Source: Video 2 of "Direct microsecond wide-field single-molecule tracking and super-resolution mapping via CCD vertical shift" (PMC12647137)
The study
The authors use an EM-CCD camera's fast row shifting to follow single molecules. After each short exposure the whole image is moved down the chip by a set number of rows, and the chip is read out once at the end, so one molecule can leave a vertical trail of spots.

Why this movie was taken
It shows raw camera frames from the variable-shift version in a living COS-7 cell at room temperature. The cell expresses Dendra2, a photoconvertible fluorescent protein, in the ER lumen. Weak 405 nm light, its power adjusted during the run, converts a few molecules to the red form, excited at 561 nm. Each frame holds 33 exposures, 500 µs apart, with shifts of 1 to 4 times 15 rows in a fixed pattern. Height therefore mixes position and time (lower is earlier within a trail); this is not an ordinary cell picture. Left, centre and right: beginning, middle and end of one run of 55,000 frames (about 80 min), with frame numbers on top. Greyscale is fluorescence. Scale bar 5 µm.

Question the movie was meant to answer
What do the raw single-molecule signals look like, and how do their number and arrangement compare between the three parts of the run?

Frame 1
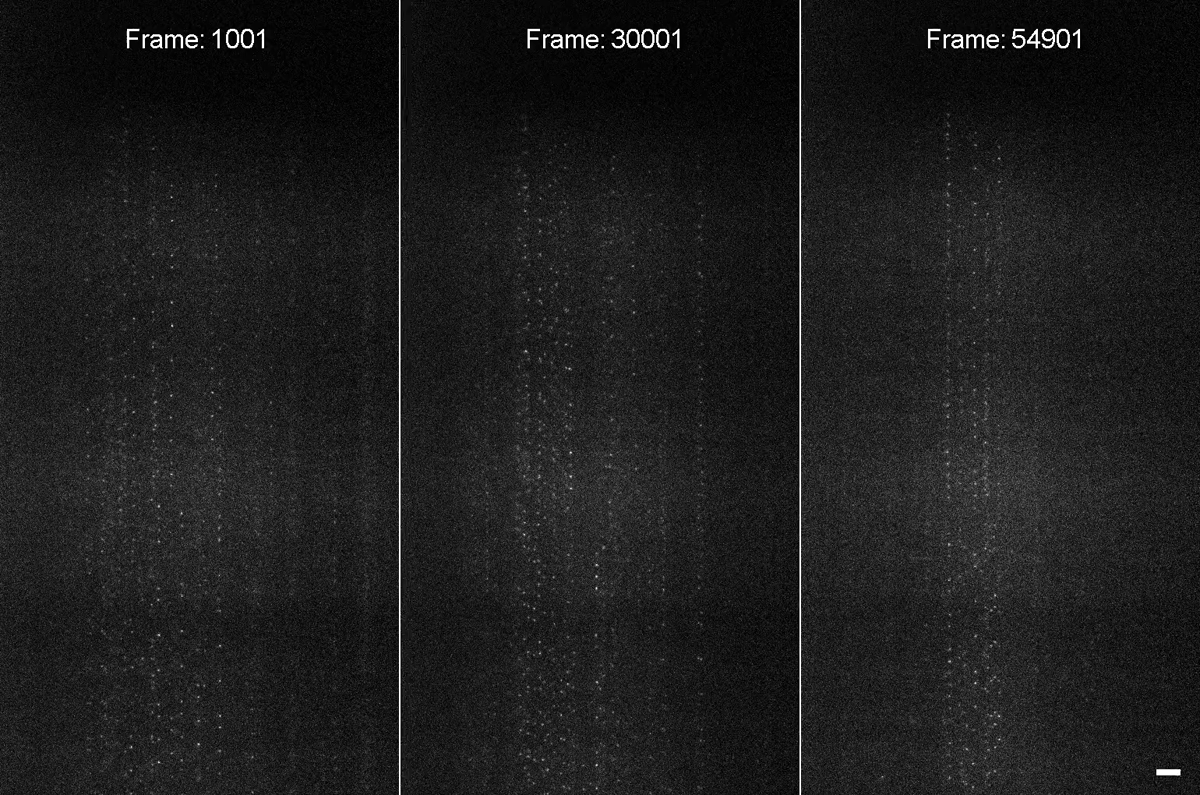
Single Dendra2 molecules are wandering through the ER lumen of this living cell, each visible as a trail of spots rather than one point. The ER is normally a continuous network of membrane tubules and sheets, and a soluble lumenal protein diffuses within it but cannot cross its membrane. Violet light cleaves the Dendra2 backbone beside the chromophore, irreversibly making the red-emitting form, so weak illumination leaves only a few molecules visible until they bleach. With 33 exposures 500 µs apart, the experiment samples about 16 ms of motion, probably enough for a free protein to explore only a micrometre or less. That fits the narrow columns with small sideways scatter seen here; vertical spacing is mostly camera shift.

Early in the run, converted molecules occupy several columns spread across the cell, some faint. At mid-run, many trails crowd together, with one well apart, whereas near the end about three or four main trails lie close together. The late cell still supplies mobile, fluorescent Dendra2, but one frame per period cannot show whether the pool has shrunk, since activation is random and the 405 nm power was adjusted. The diffuse glow is probably out-of-focus Dendra2 plus autofluorescence. ER shape cannot be read directly from these trails.

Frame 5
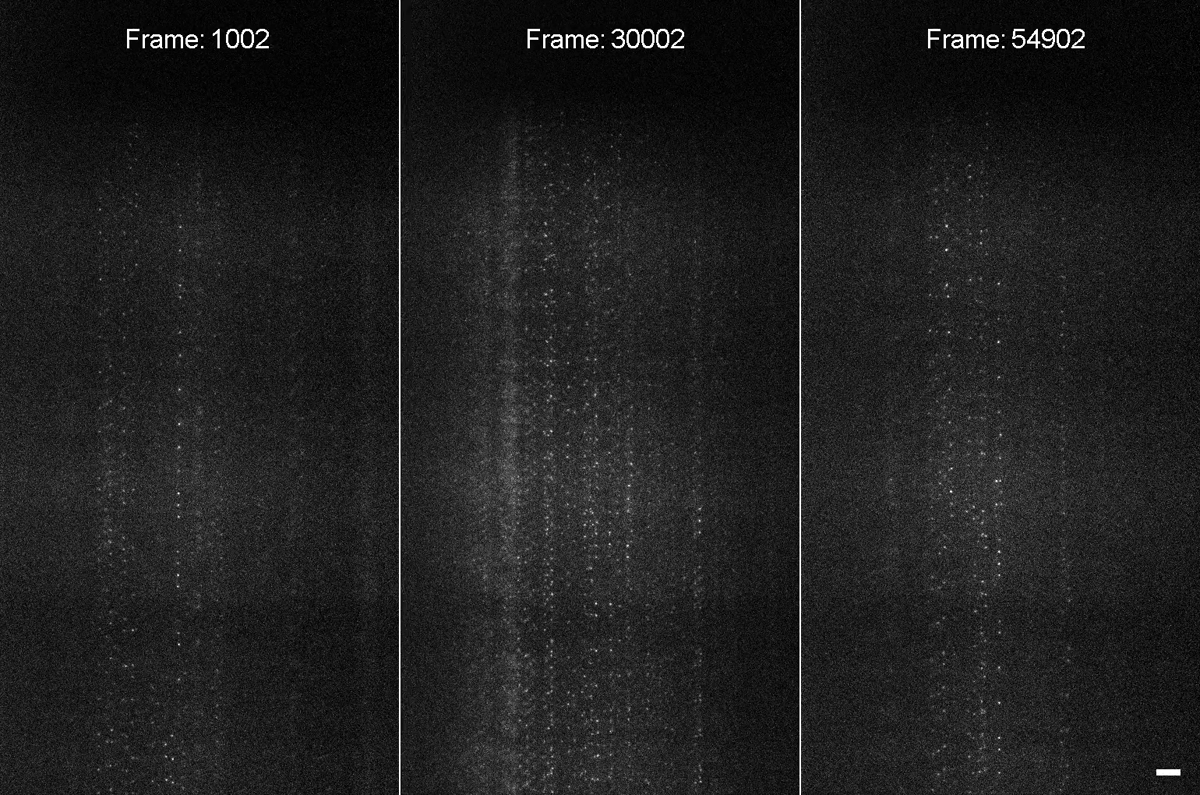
The mid-run ER takes on a sudden surge of converted Dendra2 within one frame interval: discrete spots rise by roughly three quarters and the diffuse glow by about a quarter, across the whole cell but most strongly at one side. The early and late periods show no such jump. A brief rise in 405 nm light would do this, though the movie does not report laser power. A broad, blurred band, several micrometres wide, appears where the surge is strongest. It lacks discrete spots, so it is probably out-of-focus emission from many newly converted molecules at once. The isolated trail reappears at nearly the same lateral position and is stronger, either one molecule staying locally or several in that stretch of ER.

Elsewhere the pool reshuffles, as expected when free lumenal molecules move fast and shine briefly. The run averages about 87 ms per frame, so roughly 70 ms pass unseen after each 16 ms burst, in which molecules can bleach, blink, diffuse a micrometre or so, or be newly converted. Early in the run, one strong central trail now stands out among several others; late in the run, trails stay in the same central region, with a faint outlier added.

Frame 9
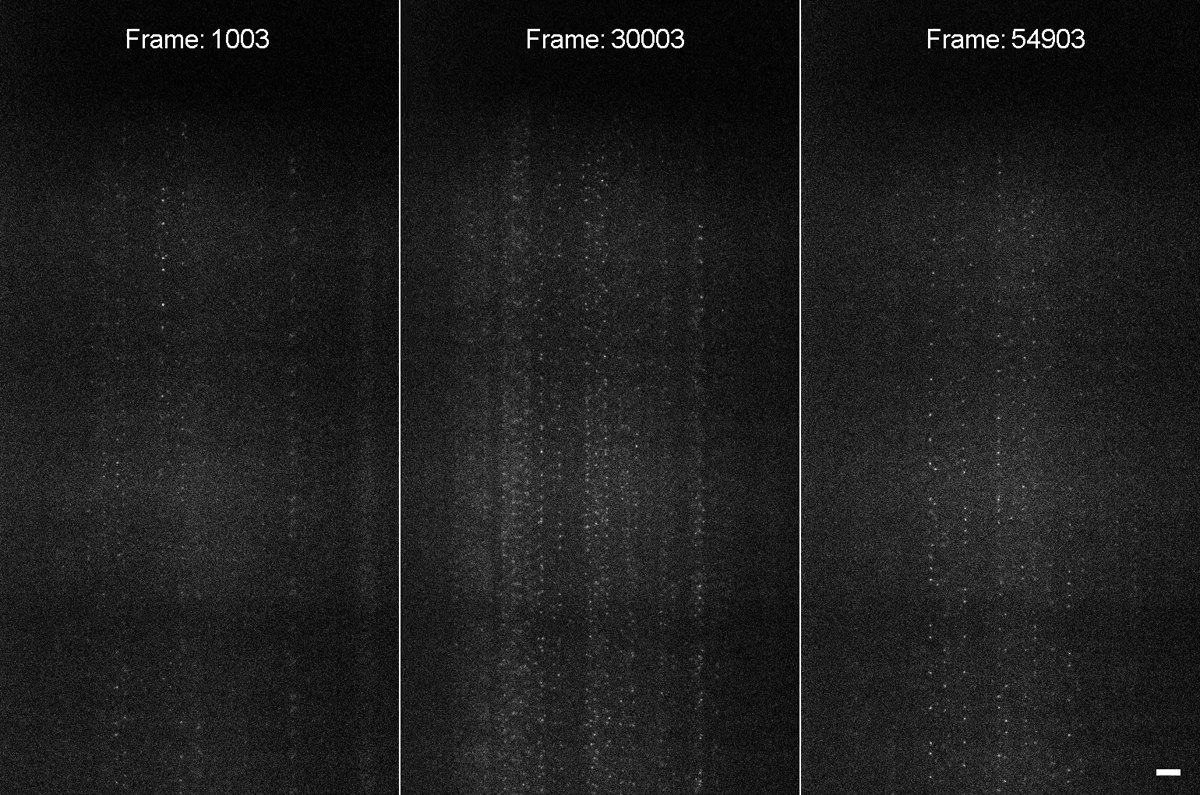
The converted Dendra2 population turns over again across the roughly 70 ms unseen gap, but not equally everywhere. Early in the run, the strong central trail gives way to weaker spots within about a micrometre of it, and another trail lies about 3-4 µm to its side. That is further than simple diffusion would usually carry a lumenal protein between frames, so it is probably a different molecule, although fast runs of tens of micrometres per second have been reported in ER tubules (PMC11643642). A sharp trail also lights up far to the side.

At mid-run, the glow from the surge has begun to fall, though many trails remain. The isolated trail is there for a third consecutive frame, now at its strongest and slightly broadened. This favours several molecules in a short stretch of ER over a single freely spreading molecule. The neighbouring blurred band now contains discrete spots, as expected if it is a dense patch of converted molecules, some of them in focus.

Late in the run, about five trails are spread more widely, so conversion still supplies usable molecules. Mid-run remains the most crowded, as a burst of 405 nm conversion would leave it.

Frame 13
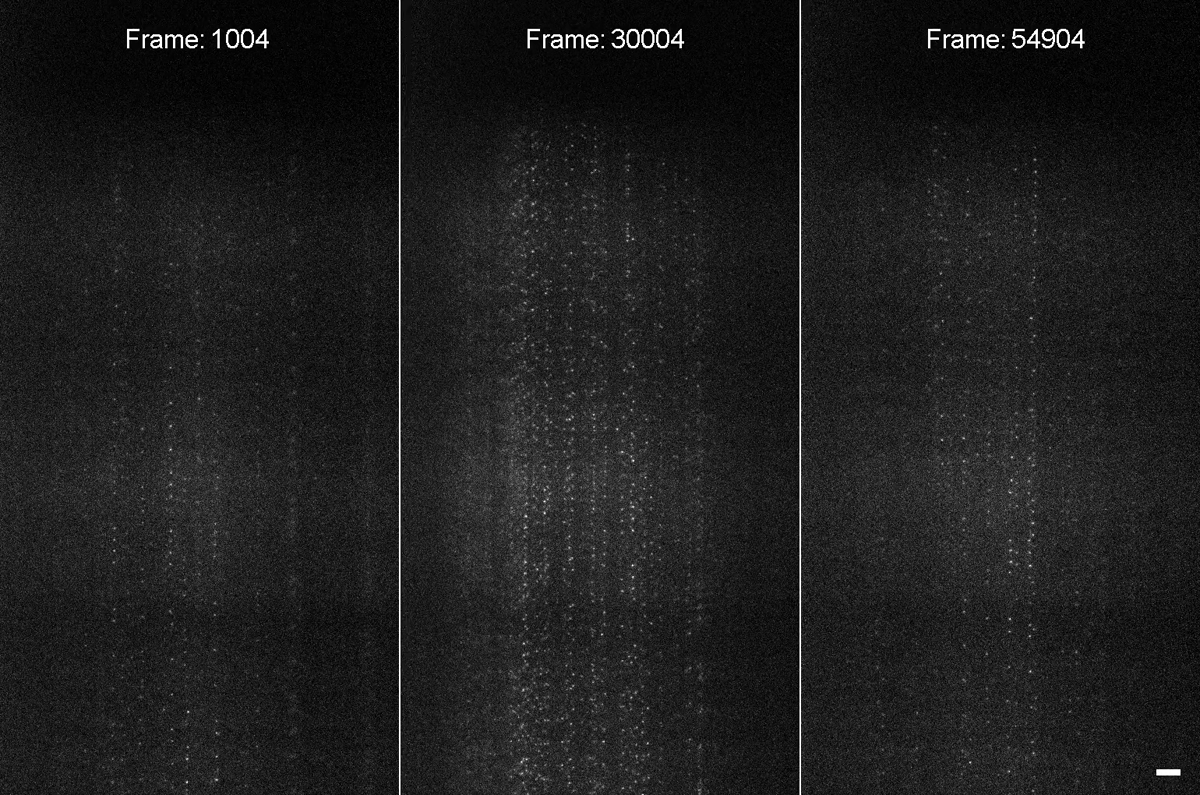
The mid-run lumen reaches its greatest number of sharp Dendra2 spots, more than twice the count three frames earlier, so the surge of conversion has filled much of the focal plane with mobile molecules. The blurred band has resolved into spotted trails, further support for a dense group of molecules, some now in focus. The isolated trail persists into a fourth frame, about 260 ms after the first, now dimmer and beside a second faint one. A freely diffusing protein would probably have spread away by then, so slow or confined molecules, or repeated occupancy of that ER stretch, remain likelier.

Early in the run, the brightest molecules form a small central group of trails, while a fuzzy column well to its side holds its lateral position from the previous frame. That position may mark a fixed feature of the cell rather than one diffusing protein. Late in the run, the former strongest trail is gone and a close pair dominates, through new conversion or movement. Both outer periods hold far fewer molecules than mid-run and show no matching rise.

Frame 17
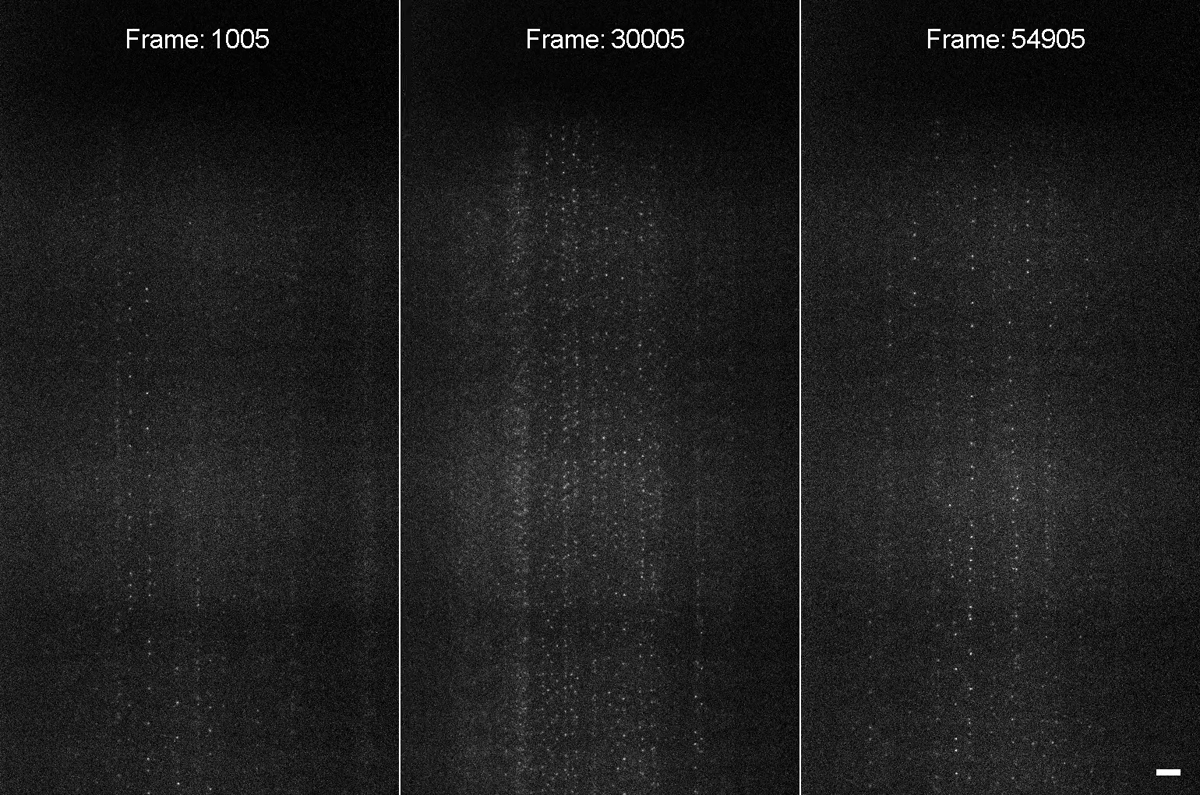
The mid-run pool of converted Dendra2 begins to drain: sharp spots drop by about a third from the previous frame and the diffuse glow also falls. After a surge, that is what bleaching and blinking would do once conversion slackens. The isolated site still emits in a fifth frame, about 350 ms after the first, weakening along with the rest of the pool, which suggests that it holds several converted molecules rather than one. The band beside the crowd is blurred again, with only weak grain inside it, so molecules there probably move through the depth of the ER or are replaced.

Early in the run, the central group has given way to a sparser set of faint trails, a change small enough for chance in a small pool. The fuzzy side column dims a little but stays at the same lateral position.

Late in the run, the close pair gives way to about five or six more widely spaced trails, so the ER still supplies convertible protein. Mid-run remains the most crowded, but less markedly.

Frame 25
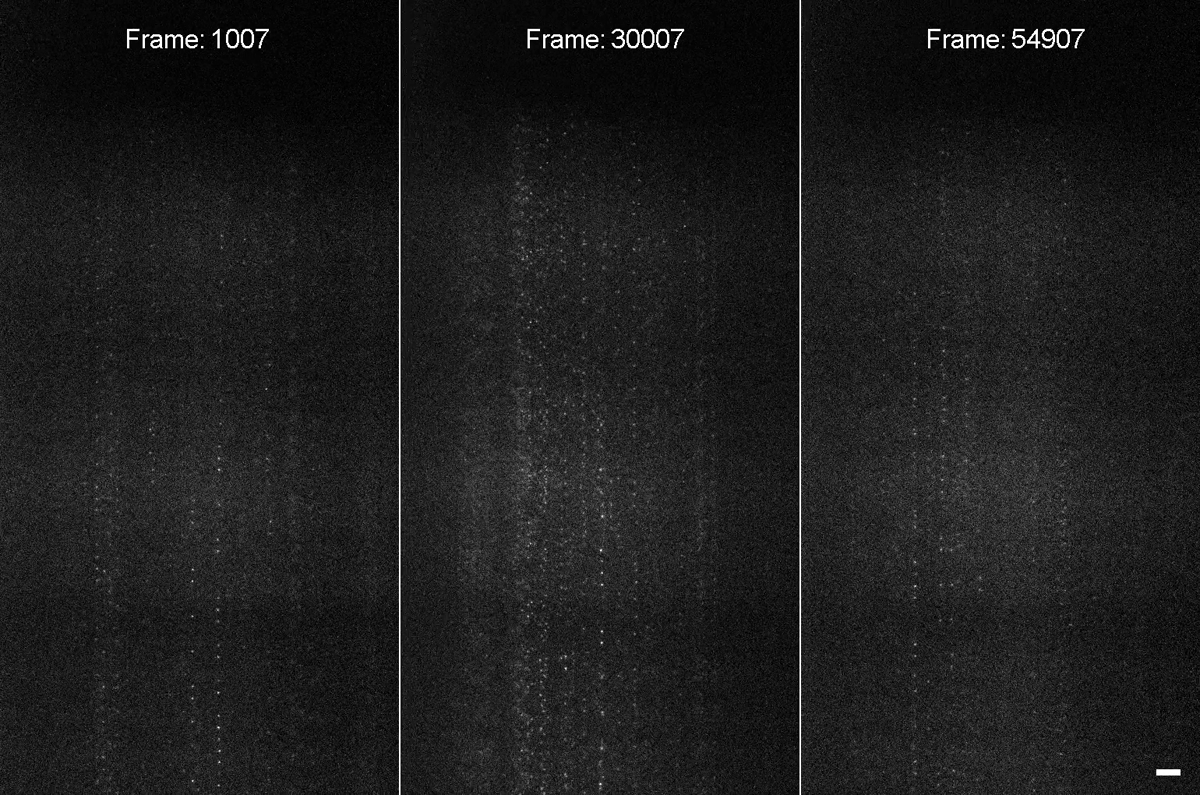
The mid-run pool of converted Dendra2 keeps draining over about 170 ms: its diffuse glow falls smoothly while the sharp trails thin, as bleaching after a surge would produce. Bright molecules are lost from the side of the crowd nearest the isolated site, and the blurred band again contains discrete spots. The isolated position still emits, about 520 ms after the first frame, but now as two diffuse columns about 2 µm apart, probably molecules out of focus.

Early in the run, a new central pair roughly 5 µm apart and a fainter group to one side replace the earlier trails, so new conversion explains them better than travel by the same proteins. The fuzzy side column persists. Late in the run, fewer, dimmer trails remain, yet one holds its lateral position throughout the interval, so persistence is not peculiar to mid-run.

Because height mixes position with time, a shared column need not be one ER site, and with several trails spread over a few tens of micrometres, some will recur at the same lateral position by chance.

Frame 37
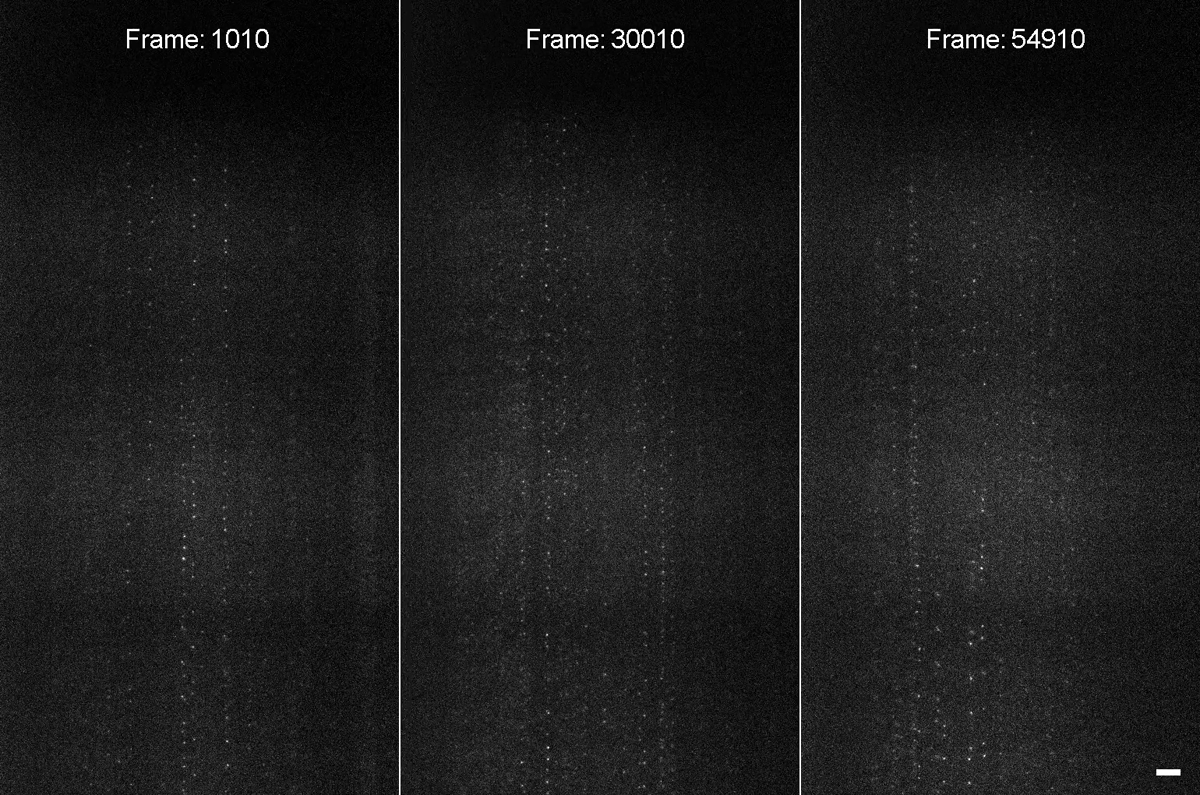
The mid-run pool of converted Dendra2 falls further over about 260 ms, and most of the sharp loss comes in the last frame. The diffuse glow has declined smoothly in step, so the whole converted pool is shrinking, not just the molecules in focus; bleaching and blinking are probably outpacing new conversion. The crowd's dense edge first smears into a hazy column, then nearly vanishes, leaving a few separate trails. The isolated position brightens to a sharp trail one frame earlier, then almost disappears. Two trails lie about 6-8 µm to its side, too far for the same proteins to have diffused there in 87 ms, so these are probably other molecules.

Early in the run, a close central pair and fainter side trails replace the previous set. Late in the run, a cluster appears beside the persistent column. That column shifts about a micrometre sideways from bottom to top, probably lumenal diffusion within the burst or a handover between neighbouring molecules.

Mid-run is no longer clearly the most crowded, so its earlier excess was a transient pulse of conversion rather than a stable feature of that period.

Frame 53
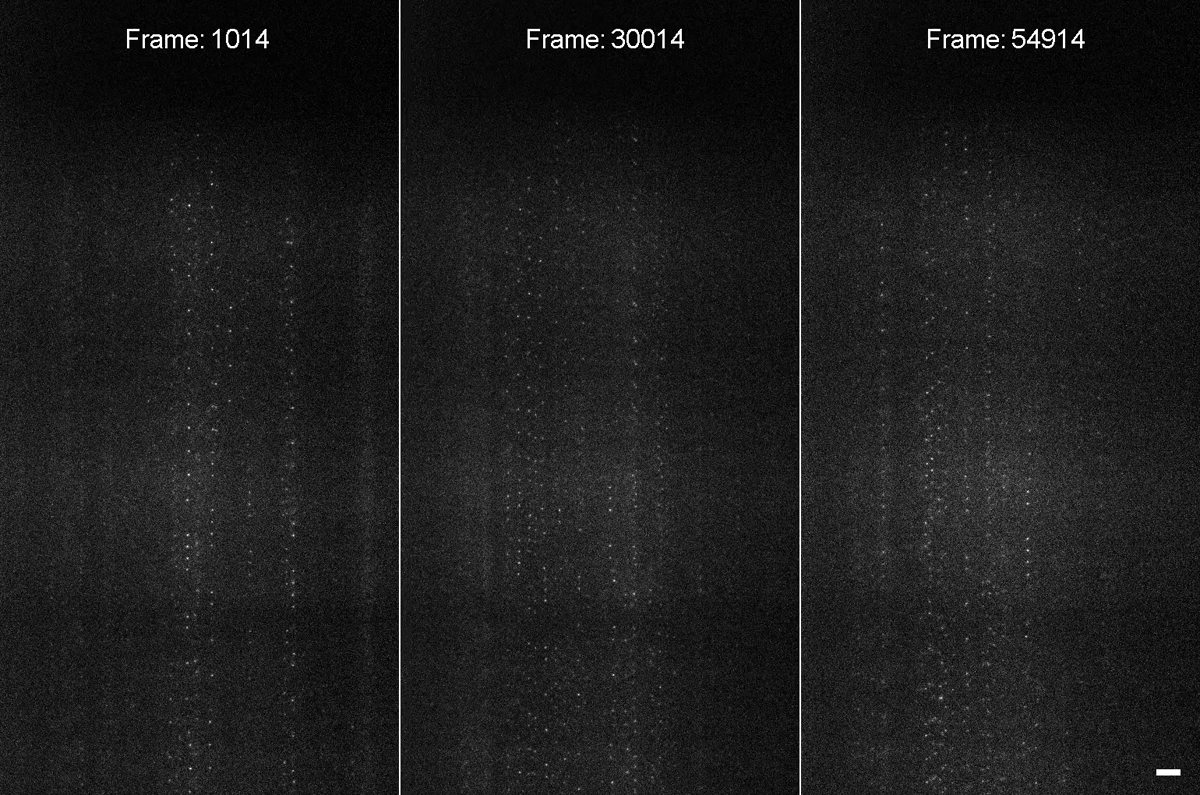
Brief bursts and lulls in the number of visible Dendra2 molecules dominate the early and late periods over about 350 ms, probably because random conversion, bleaching, blinking and focus loss act on a small pool. Late in the run, the ER lumen shows a dense set of trails, thins over the next 90 ms, falls to a few weak trails, then regains several clear ones one frame later. Such rapid recovery shows that the lull was not exhaustion of convertible protein. The earlier persistent column is lost, while another, about 6 µm away, keeps recurring at varying strength.

Early in the run, molecules dwindle to one weak central trail, then a strong central group and a side trail appear. The side trail lies on the fuzzy column that has held its position from the start, so it may be a molecule crossing a fixed feature.

Mid-run shows several bright trails again, but its diffuse glow is still declining, so the converted pool left by the surge is probably still running down while chance brings a few molecules into focus. With the surge mostly spent, no period is consistently the most crowded.

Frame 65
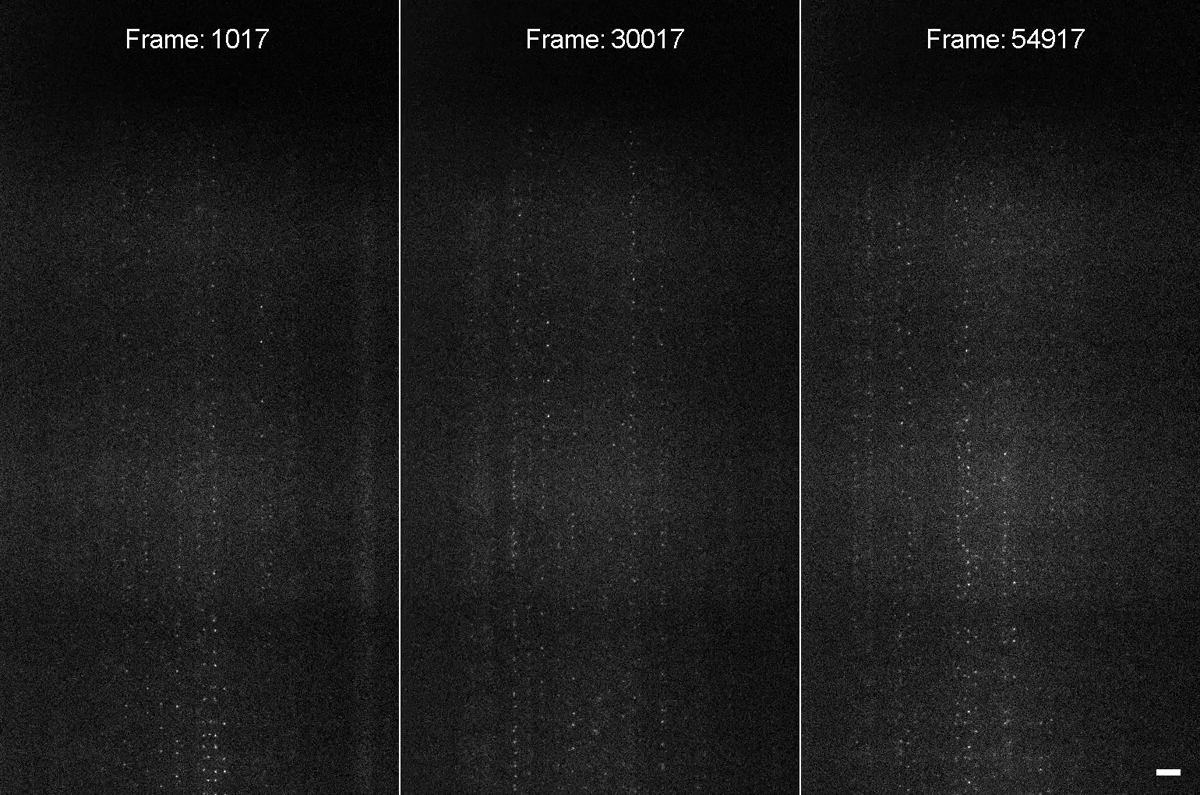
The Dendra2 pool keeps exchanging within the ER, though some lateral positions remain occupied. Late in the run, one strong trail returns to a column that held molecules a few frames earlier and stays within about half a micrometre laterally for three frames, roughly 170 ms, while most neighbours change. The earlier occupation, interrupted by a frame without it, makes successive molecules sharing a column at least as likely as one confined protein.

Mid-run thins at first, then two different bright trails appear in turn, and by the end two well-separated columns occupied at the start are strong again. Early in the run, the strong side trail fades within one frame. Several central trails follow, and the last frame is mostly faint except for a tight cluster low in the burst.

An early-run hazy column farther to the side outlasts these changes without clear spots, unlike the nearby single molecules. It is probably out-of-focus emission from many proteins, or a stationary autofluorescent body. Late-run ends the most populated, with over half as many spots again as mid-run and about twice the early count, though a single frame's lead may be temporary.

